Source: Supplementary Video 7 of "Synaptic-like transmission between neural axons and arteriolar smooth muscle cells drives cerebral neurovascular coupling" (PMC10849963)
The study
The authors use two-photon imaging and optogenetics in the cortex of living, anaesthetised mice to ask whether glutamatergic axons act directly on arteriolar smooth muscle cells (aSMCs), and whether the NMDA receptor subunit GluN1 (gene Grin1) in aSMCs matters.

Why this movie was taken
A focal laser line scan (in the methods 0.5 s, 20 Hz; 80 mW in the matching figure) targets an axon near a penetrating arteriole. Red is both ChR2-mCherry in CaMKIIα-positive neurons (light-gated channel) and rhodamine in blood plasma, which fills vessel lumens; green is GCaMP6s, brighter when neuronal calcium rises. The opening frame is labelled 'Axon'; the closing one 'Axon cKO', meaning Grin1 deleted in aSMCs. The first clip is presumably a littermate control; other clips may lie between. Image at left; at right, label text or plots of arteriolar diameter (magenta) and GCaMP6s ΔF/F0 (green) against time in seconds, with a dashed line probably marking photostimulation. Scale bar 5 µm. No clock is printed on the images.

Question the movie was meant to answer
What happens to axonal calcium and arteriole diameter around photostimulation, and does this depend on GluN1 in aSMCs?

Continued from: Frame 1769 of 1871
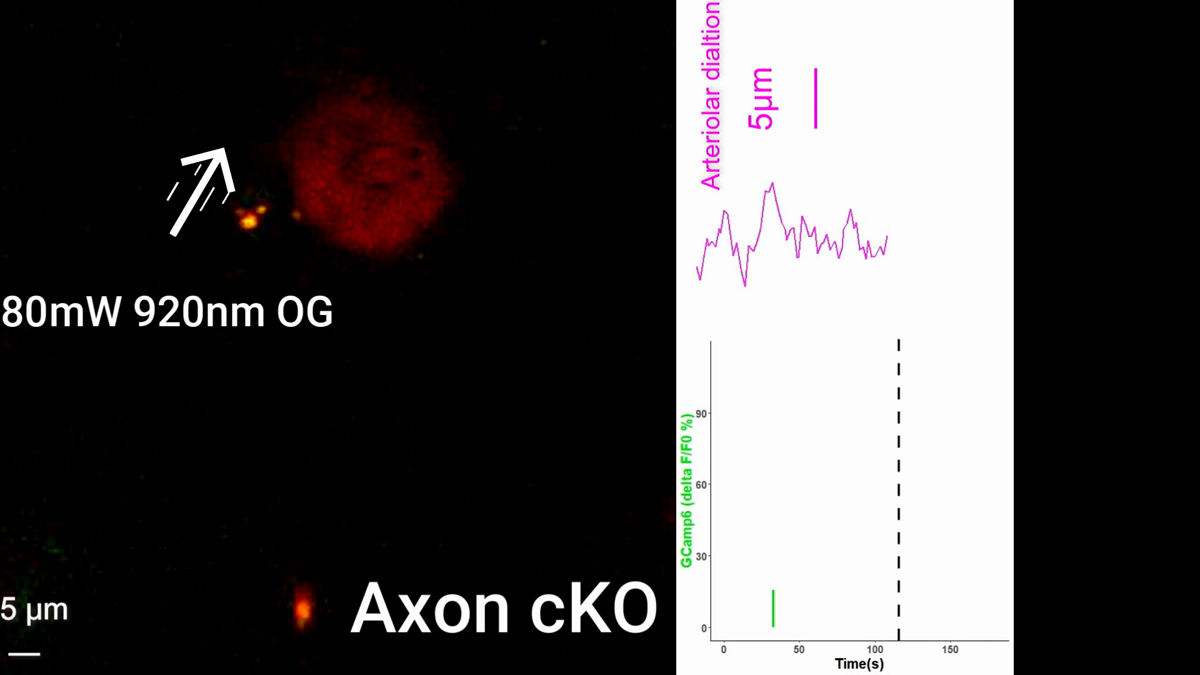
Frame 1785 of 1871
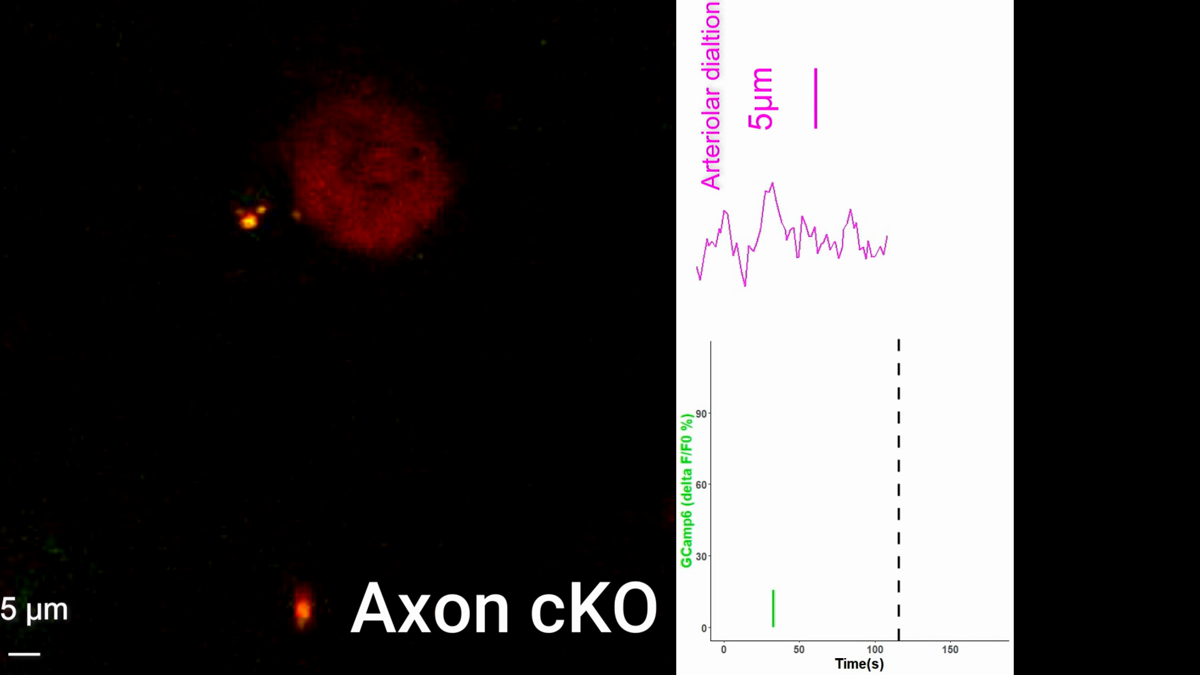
The axon and the knockout arteriole show no physiological change here. Red-cell gaps in the lumen, the granules beside the wall and both traces stay fixed while the stimulation mark disappears, so this is still one held image. It therefore cannot count as a failed dilation: diameter remains plotted only to about 108 s, before the dashed line, and no calcium event follows the light.

With the arrow gone, the tissue at its tip, roughly 10 µm from the lumen, shows no axon above background in GCaMP6s or ChR2-mCherry. This gives a dark starting point, but whether the fibre is quiet, dim or out of focus remains unknown. In the first clip, the axon lit within seconds of the light and the arteriole widened about 13 s later, so the first live half-minute after the line matters most. A calcium burst must appear before an unresponsive vessel can be attributed to missing muscle GluN1.

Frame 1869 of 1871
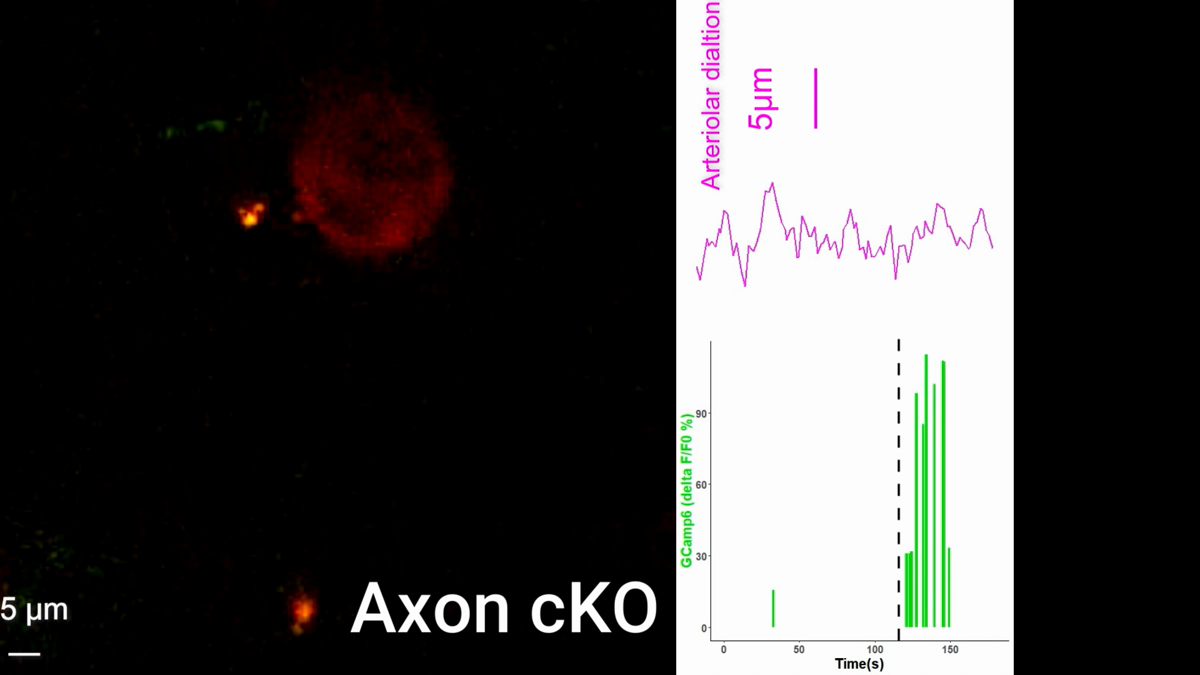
The axon raises its calcium strongly, yet the arteriole lacking muscle GluN1 does not dilate. Small plotted events of about 30% start within 4–8 s of the light, then a dense burst reaches 85–115% and ends near 150 s. In the tissue, a thin, beaded fibre leading toward the vessel becomes visible in GCaMP6s about 10 s after the light, with beads up to about 4 µm from the plasma. It stays lit to the end, past the last plotted event, as the first clip's axon did. It was therefore probably quiet earlier, rather than out of focus, and its calcium rise extends close to the wall.

Diameter makes only brief rises near 142 and 170 s, smaller than the spontaneous peak before the light. The lumen averages the same width before and after, about 24 µm with 1 µm of scatter, so a dilation like the first vessel's, about 2.8 µm by the same measure, should have shown. The plotted burst is larger than the first axon's, which makes weak drive less likely, although ΔF/F0 depends on resting brightness and this fibre looks dimmer. Muscle GluN1 is probably needed to turn axonal glutamate into relaxation, which argues against heating or GluN1-independent signals as sufficient. Glutamate release is not measured, however, and this is one vessel followed for about a minute.

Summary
Smooth muscle tone sets how much blood a penetrating arteriole carries. The movie tests whether an axon beside the wall can relax that muscle through glutamate acting on muscle GluN1. In the first clip, photostimulation was followed within seconds by axonal calcium events of about 50–60% ΔF/F0. About 13 s after the fibre lit, the arteriole dilated, its lumen widening from roughly 19 to 22.5 µm. Plotted diameter peaked about 35 s after the light and fell near baseline by about 180 s; the lumen gave back half to two-thirds of its gain. The dendrite and soma, stimulated near 117 s, also raised their calcium, reaching about 165% at the dendrite's fork and 250% in a brief flare of the cell body, but their vessels showed no sustained dilation. In the final clip, with muscle GluN1 deleted, light near 116 s was followed by an axonal burst of 85–115%, yet the arteriole only fluctuated around baseline. Axonal activity therefore probably dilates arterioles through muscle GluN1. Glutamate release, receptor opening and muscle calcium were not seen.

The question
After photostimulation, axonal calcium rises and the arteriole dilates, then partly recovers (frames 329 and 513). Without GluN1 in smooth muscle, axonal calcium also rises, but no dilation follows (frame 1869), so the response appears to depend on it. Dendritic and somatic activity without dilation (frames 857 and 1357) supports axonal output as the trigger, although those targets lay farther from the lumen, roughly 19–30 µm. The movie answers partly. It shows one vessel per condition, the first clip is only presumed to be a control, and the knockout was followed for about a minute. Plotted dilation is several times what the lumen shows, the soma clip's section shifted at the light, and diameter traces are aligned with the light only to within several seconds.

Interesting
1. In both axon clips the fibre stays GCaMP6s-bright for about a minute after a stimulus of about 0.5 s, although the plots show separate events, and the first arteriole narrows again while its axon is still lit. Release may run down, the muscle may become refractory, or the glow may reflect laser stress rather than firing. Moderate confidence in the sustained glow, low in its cause. Test with a glutamate sensor, smooth muscle calcium imaging, lower power and ChR2-negative axons.

2. The lumen widens about 13 s after the axon lights, against 1–2 s for usual neurovascular coupling in rodents (PMC11369082). NMDA receptor opening admits calcium and depolarises cells (PMC9965111), which by itself would be expected to constrict muscle, so a slower intermediate step may turn it into relaxation. Low to moderate confidence, from one vessel. Test with fast imaging of muscle calcium and voltage, and with blockers of potassium channels and nitric oxide synthesis.

3. The dendrite's calcium flared about sevenfold at its fork for several seconds and then collapsed, while the trunk and the stretch beside the wall stayed nearly unchanged (frames 857–921). This could be a local NMDA spike or clustered synaptic input. Moderate confidence that it was local, since the steady stretch was mostly not saturated. Test with somatic recording and local NMDA receptor block.

